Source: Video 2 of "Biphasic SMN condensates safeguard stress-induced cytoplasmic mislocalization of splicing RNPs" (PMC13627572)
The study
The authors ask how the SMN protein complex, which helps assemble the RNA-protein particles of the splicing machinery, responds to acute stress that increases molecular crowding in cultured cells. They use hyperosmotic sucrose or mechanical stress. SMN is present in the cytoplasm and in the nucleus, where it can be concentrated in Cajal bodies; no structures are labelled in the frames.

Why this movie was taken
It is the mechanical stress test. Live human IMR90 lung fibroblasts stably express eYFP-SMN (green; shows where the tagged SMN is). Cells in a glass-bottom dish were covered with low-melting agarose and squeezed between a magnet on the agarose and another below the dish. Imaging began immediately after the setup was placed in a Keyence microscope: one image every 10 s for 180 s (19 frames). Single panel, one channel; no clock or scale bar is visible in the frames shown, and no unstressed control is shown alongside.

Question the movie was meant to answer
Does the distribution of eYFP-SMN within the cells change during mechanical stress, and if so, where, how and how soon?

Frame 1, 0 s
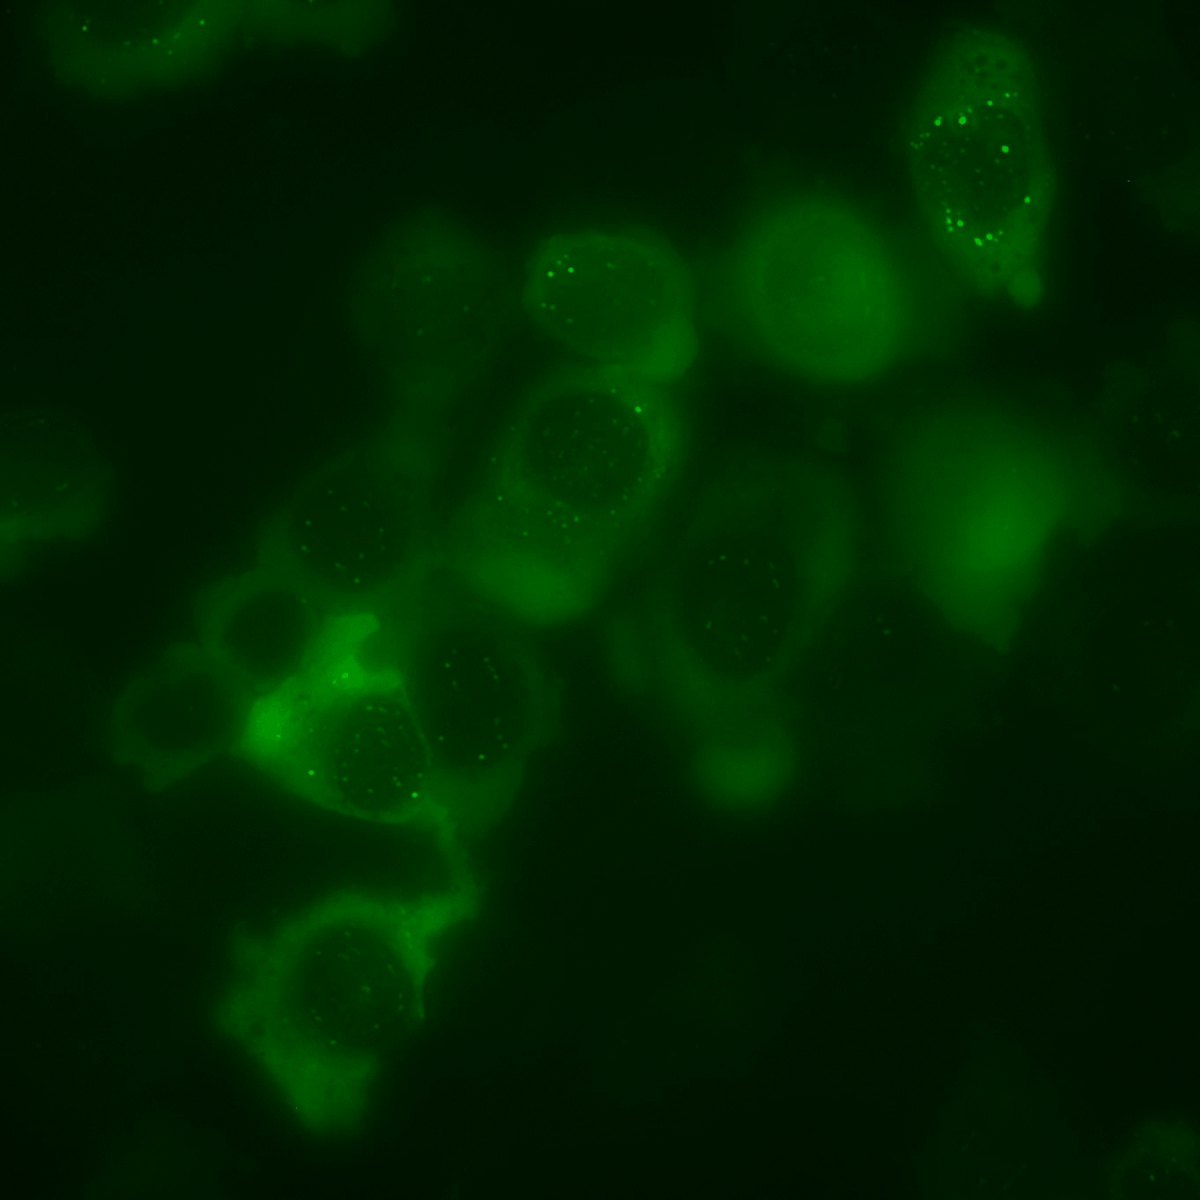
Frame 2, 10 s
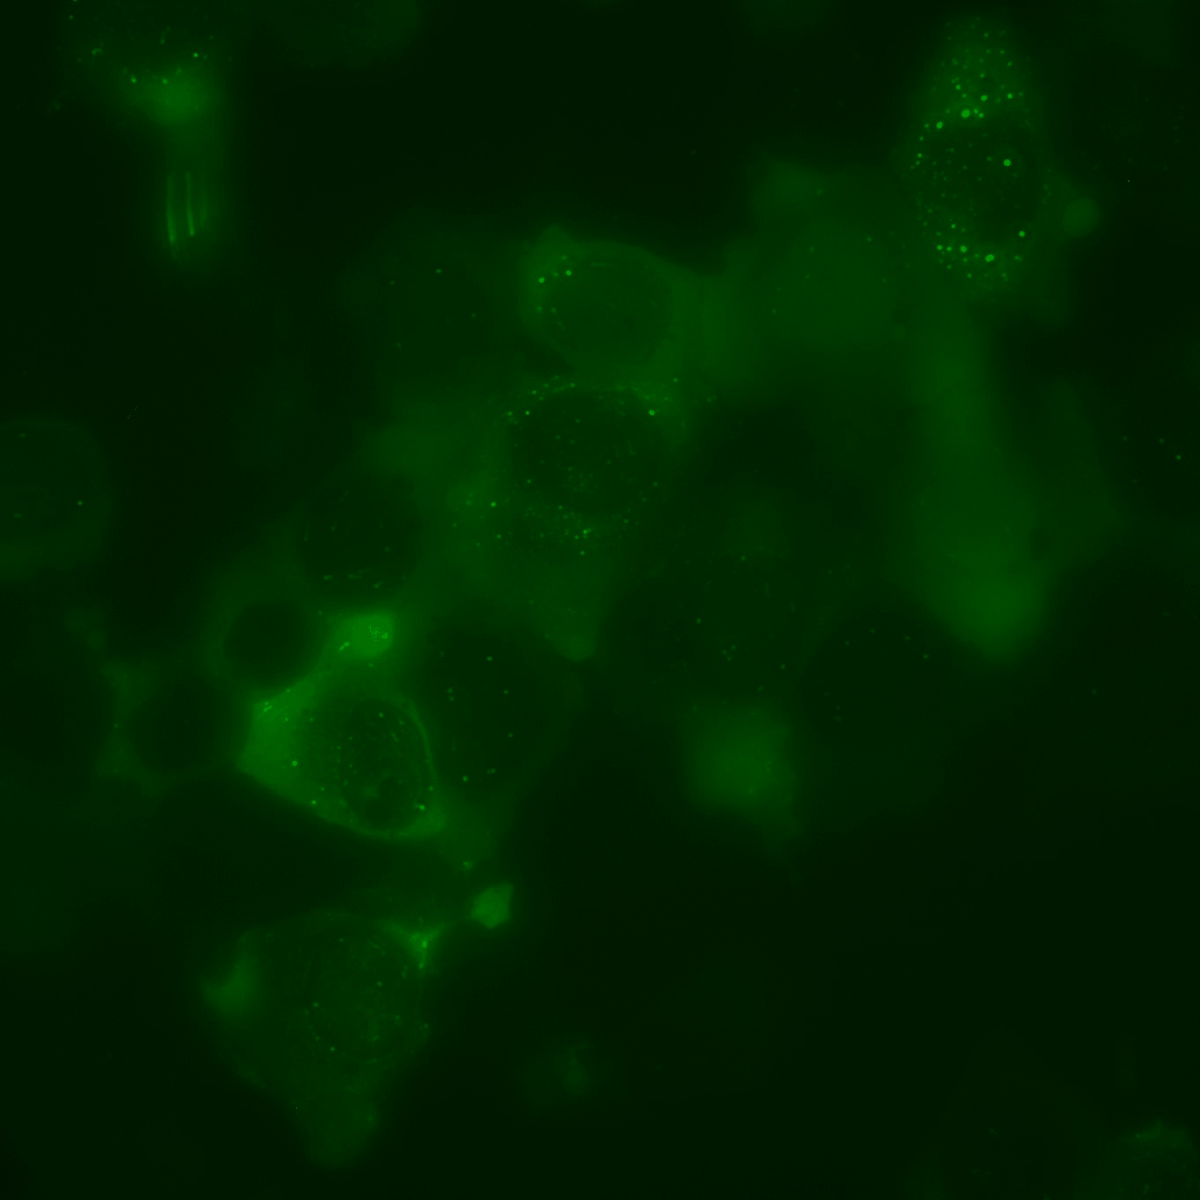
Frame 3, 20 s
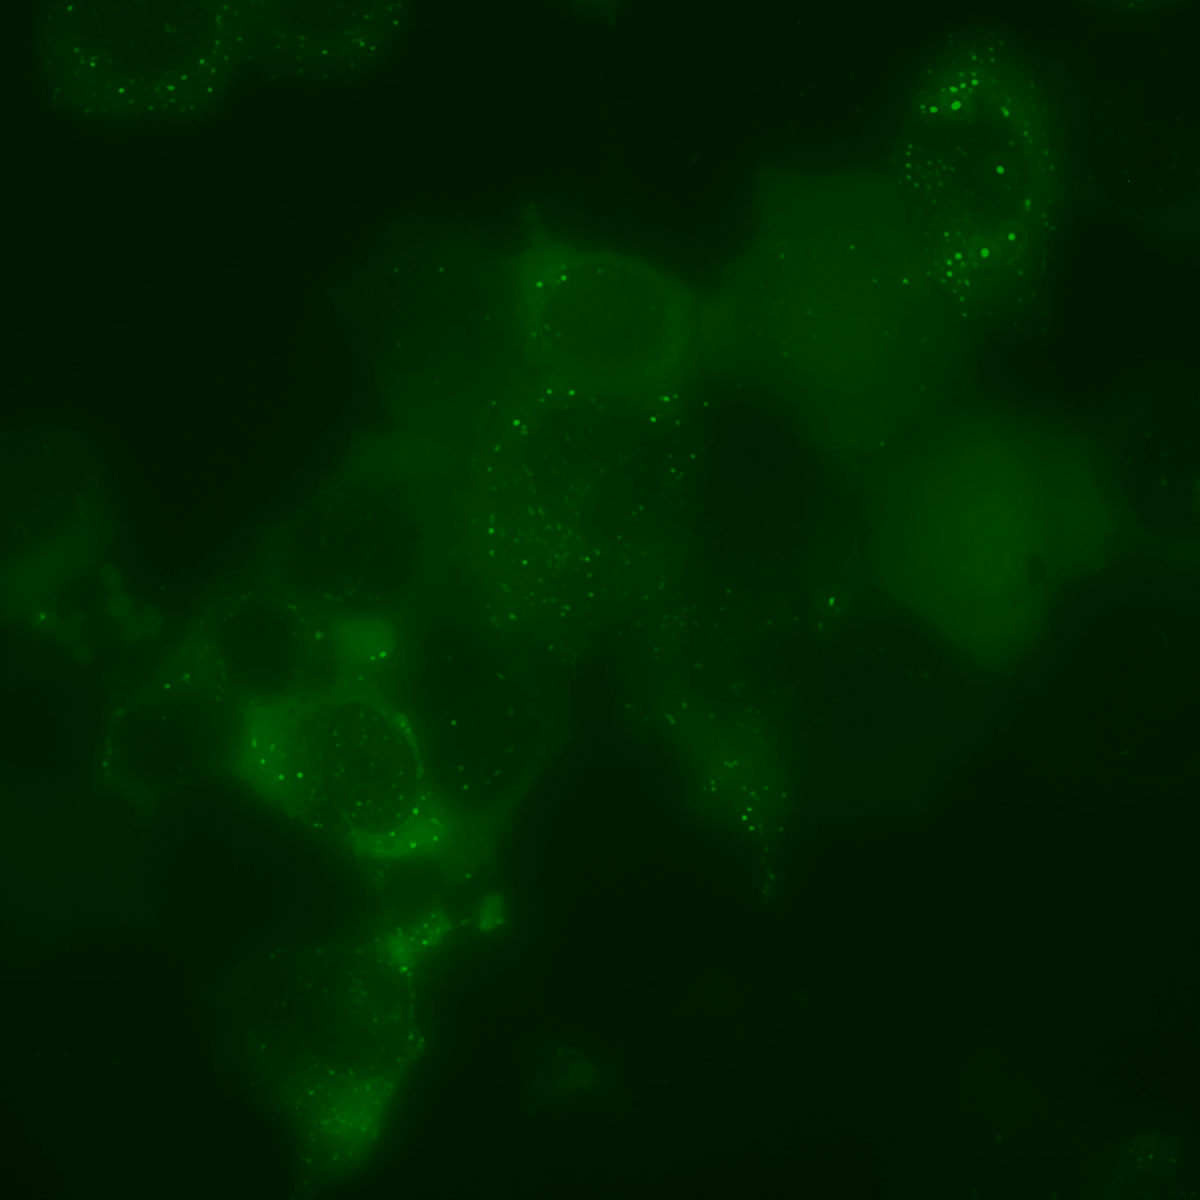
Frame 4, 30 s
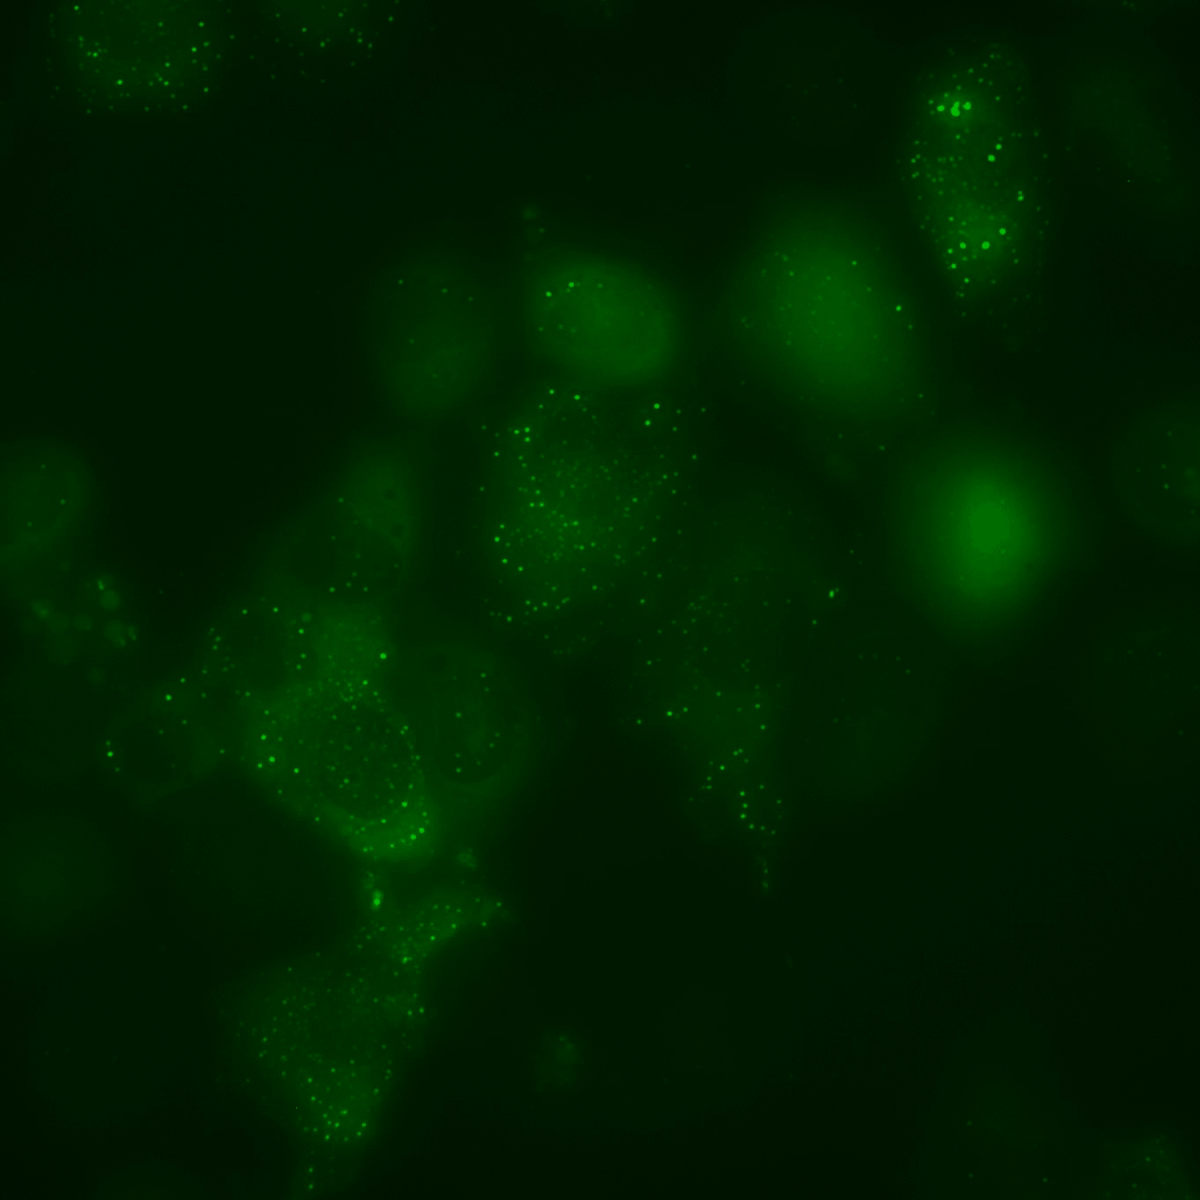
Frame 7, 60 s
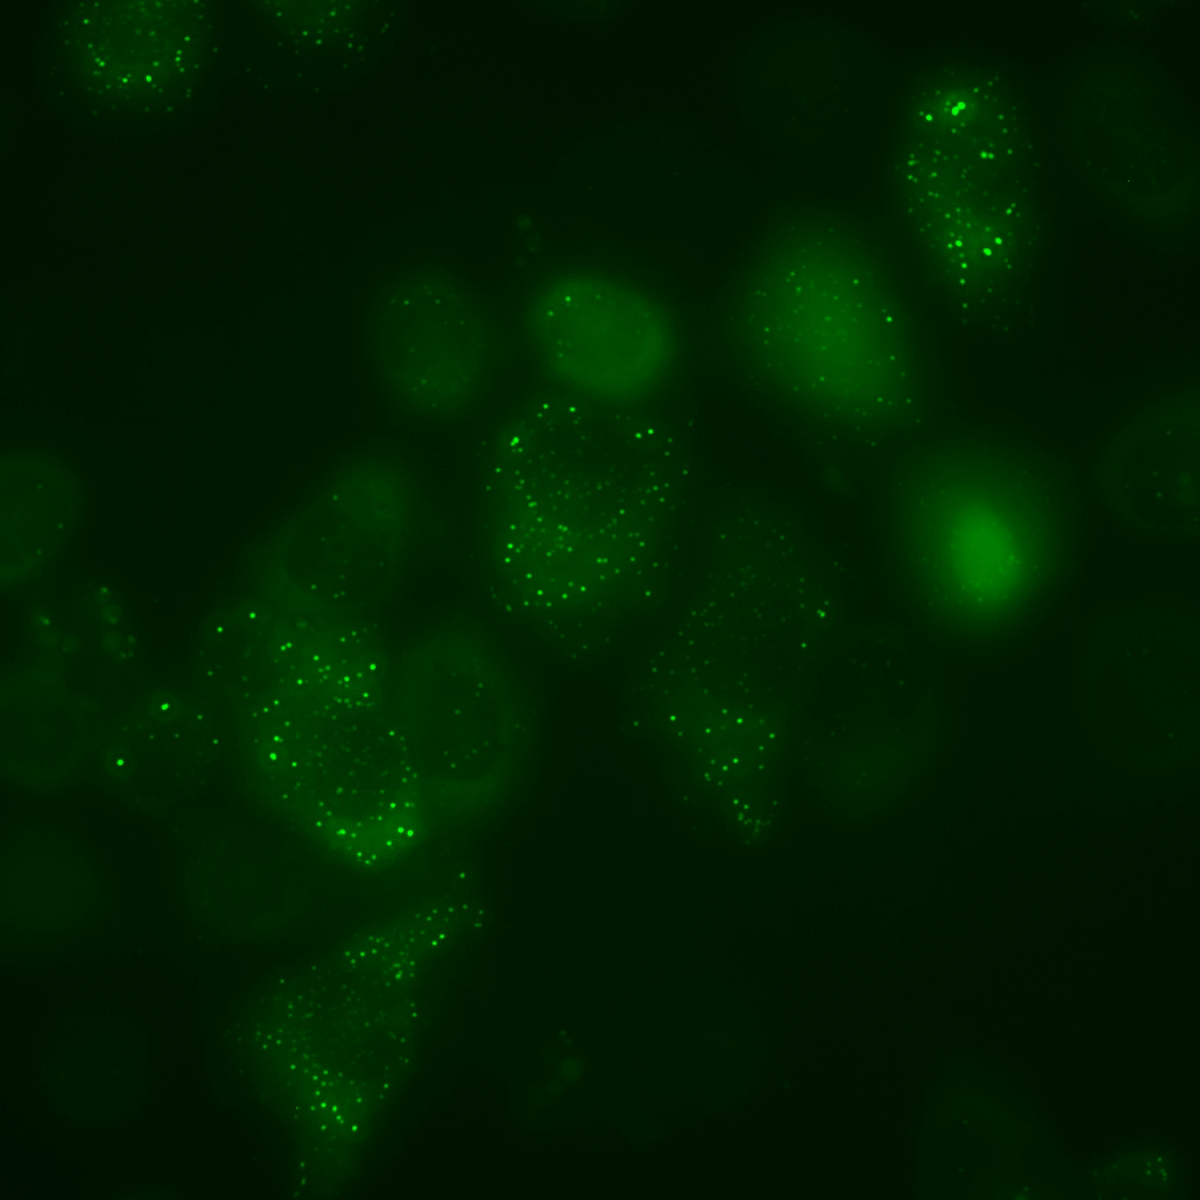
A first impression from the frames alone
On recoil, diffuse cells regain their diffuse eYFP-SMN glow but granular cells do not: condensation, leakage, or both?. Seen: nearly all cells dim when flattened at 10-20 s. At 30 s the thick cells draw in and their diffuse glow returns. The central, bright and lowest cells draw in less, keep a much dimmer background than at 0 s, and become granular. All cells share the same illumination, so bleaching alone should not split them this way. The notes already say that granules gained less light than the bright cell lost. Established: severe compression can rupture plasma membranes, letting soluble protein escape and calcium enter. Inference: some granular cells may have been briefly permeabilised, losing soluble SMN while condensed SMN stays behind, possibly with ionic changes that promote condensation. Against a simple leak, total light in the bright cell's area barely changes from 30 to 60 s, so any loss would have to be mostly early. A persistently flatter shape could also explain the dimmer background.

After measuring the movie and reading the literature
Granular cells look dimmer, not clearly emptied
In one movie of squeezed cells, 5 of 5 cells whose SMN protein gathered into granules kept a dimmer background than 4 of 5 neighbours, yet total light fell by a similar amount in both groups, so cell shape plus granule formation explains the contrast better than protein leaking only from granular cells.

What could not be tested comes first: there is no dye, inert tracer, z-stack, repeat or unsqueezed control, so membrane integrity is untested and all statements concern one movie.

The first reader noticed that rounded cells regain a diffuse SMN glow after flattening while granular cells stay dim, and proposed that granular cells had leaked. The contrast is there. With granules removed, 5 of 5 granular cells have a brightest diffuse level of 0.49-0.74 of the start at 60 s, against 0.86-0.99 in 4 of 5 non-granular cells. The exception, a thin cell without new granules, stays at 0.62. Two granular cells partly recover, and two of three thick cells gain spots, so this is a gradient, not two classes.

A leak confined to granular cells predicts less total light in them. At 60 s their totals are 0.59-0.69 of the start, against 0.63-0.71 in non-granular cells; at 180 s both groups average 0.68. Taking away 20% of a granular cell's light in simulation shifts its ratio by about 0.12, so a loss that large should be visible; 5-10% might not be. During recoil, non-granular cells gain no total light (0.99) although the thick ones brighten and shrink. In widefield this is what thickening does. Spots also rise before recoil in two of three granular cells counted.

Several results pull the other way. Granular means are 0.03-0.04 lower at 30-60 s; assuming display gamma of 1.6-2.2 the early gap is 0.06-0.10 (p=0.01, uncorrected), vanishing by 180 s. The top-right granular cell contracts as much as thick cells yet has the lowest total and a reduced peak, which geometry alone does not explain. Five fainter, contaminated regions range from 0.65 to 0.84, so the drop is not uniform. Blebs appear beside two small cells; the one measured regains most of its light as granules form, but neighbours contaminate it.

I favour shape change plus condensation on a shared dimming, about 70%. The cause of that dimming is unresolved: eYFP photoswitching (general effect in PMC4169462), optics, ions, or leakage from every cell.

The source paper already reports instant unmixing of SMN under mechanical stress and attributes it to solvent loss and crowding. The passages read do not discuss this contrast, and the supplements, by figure or legend, do not show this experiment. Condensation within seconds of volume loss is known (PMC7948973). What remains is a caution: single-plane brightness should not be read as protein loss when cells change thickness.

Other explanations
1. Brief rupture of granular cells with loss of soluble SMN as the main cause of the contrast (about 10%). For: blebs near two small left-hand cells at 10-30 s; lower granular means at 30-60 s, larger if gamma is 1.6-2.2; top-right total 0.59. Against: groups match at 180 s. In the one small cell measured, light falls 221, 163, 133 and returns to 177 and 203 thousand units at 30 and 60 s, unlike escaped protein, though neighbours' glow contaminates it and its diffuse level recovers only from 9 to 13.5 of an original 18.5.

2. Leakage from all cells causes the shared drop (about 10%). For: background rises as cells dim while whole-frame signal stays 0.99. Against: it occurs equally in cells that stay diffuse; flattening and defocus also raise background. It would not explain the split.

3. Shared drop from eYFP photoswitching, changed illumination, or an ionic/pH effect on eYFP (plausible, inseparable). For: fast drop then plateau in both groups; photoswitching with biphasic decay, YFP included, is described in PMC4169462. Against: no unsqueezed control, and the drop coincides with flattening. Steady irreversible bleaching alone does not give a plateau.

4. Condensation without any shape effect (about 10%). Against: 1 thin non-granular cell stays dim; 2 of 3 thick cells gain spots while regaining glow.

5. Calcium or ion entry promoting condensation: untestable in one channel.

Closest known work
Nearest: PMC13627572 (opened), same movie; reports condensation of cytoplasmic SMN under squeezing. Left over: only the diffuse/granular brightness contrast and its light budget.
PMC7948973 (passages opened): hyperosmotic phase separation; many proteins condense in about 10 s of volume loss, graded with its size. Same: speed, graded response. Differs: osmotic, not squeezing; SMN not the subject of the passages read.
PMC9898560 (passages opened): confinement raises paraspeckle numbers. Same: mechanical confinement and condensates. Differs: nuclear bodies in cells migrating in channels.
PMC4169462 (passages opened): photoswitching of GFP-family tags; bears only on the shared dimming.
PMC12262303 (listing only, not opened): DCP1A condensates in osmotically compressed cells.
My searches found no paper on selective leakage with retained SMN condensates.

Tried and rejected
A large leak confined to granular cells: totals overlap, and a simulated 20% loss would have shown. Steady bleaching as sole cause of the drop: group totals are level after 40 s. Saturation: negligible before 140 s. Area by a fixed low threshold: it filled the region in crowded cells, so half-maximum area was used, itself only approximate. Nuclear level by hand-placed discs, 0 to 60 s: central 29 to 20, bright 35 to 28, lowest 26 to 24, thin non-granular 20 to 22; mixed, and it does not separate leak from condensation. First spot and small-cell run gave no output; rerun in a check. Video 1 as a light-budget control: clipped.

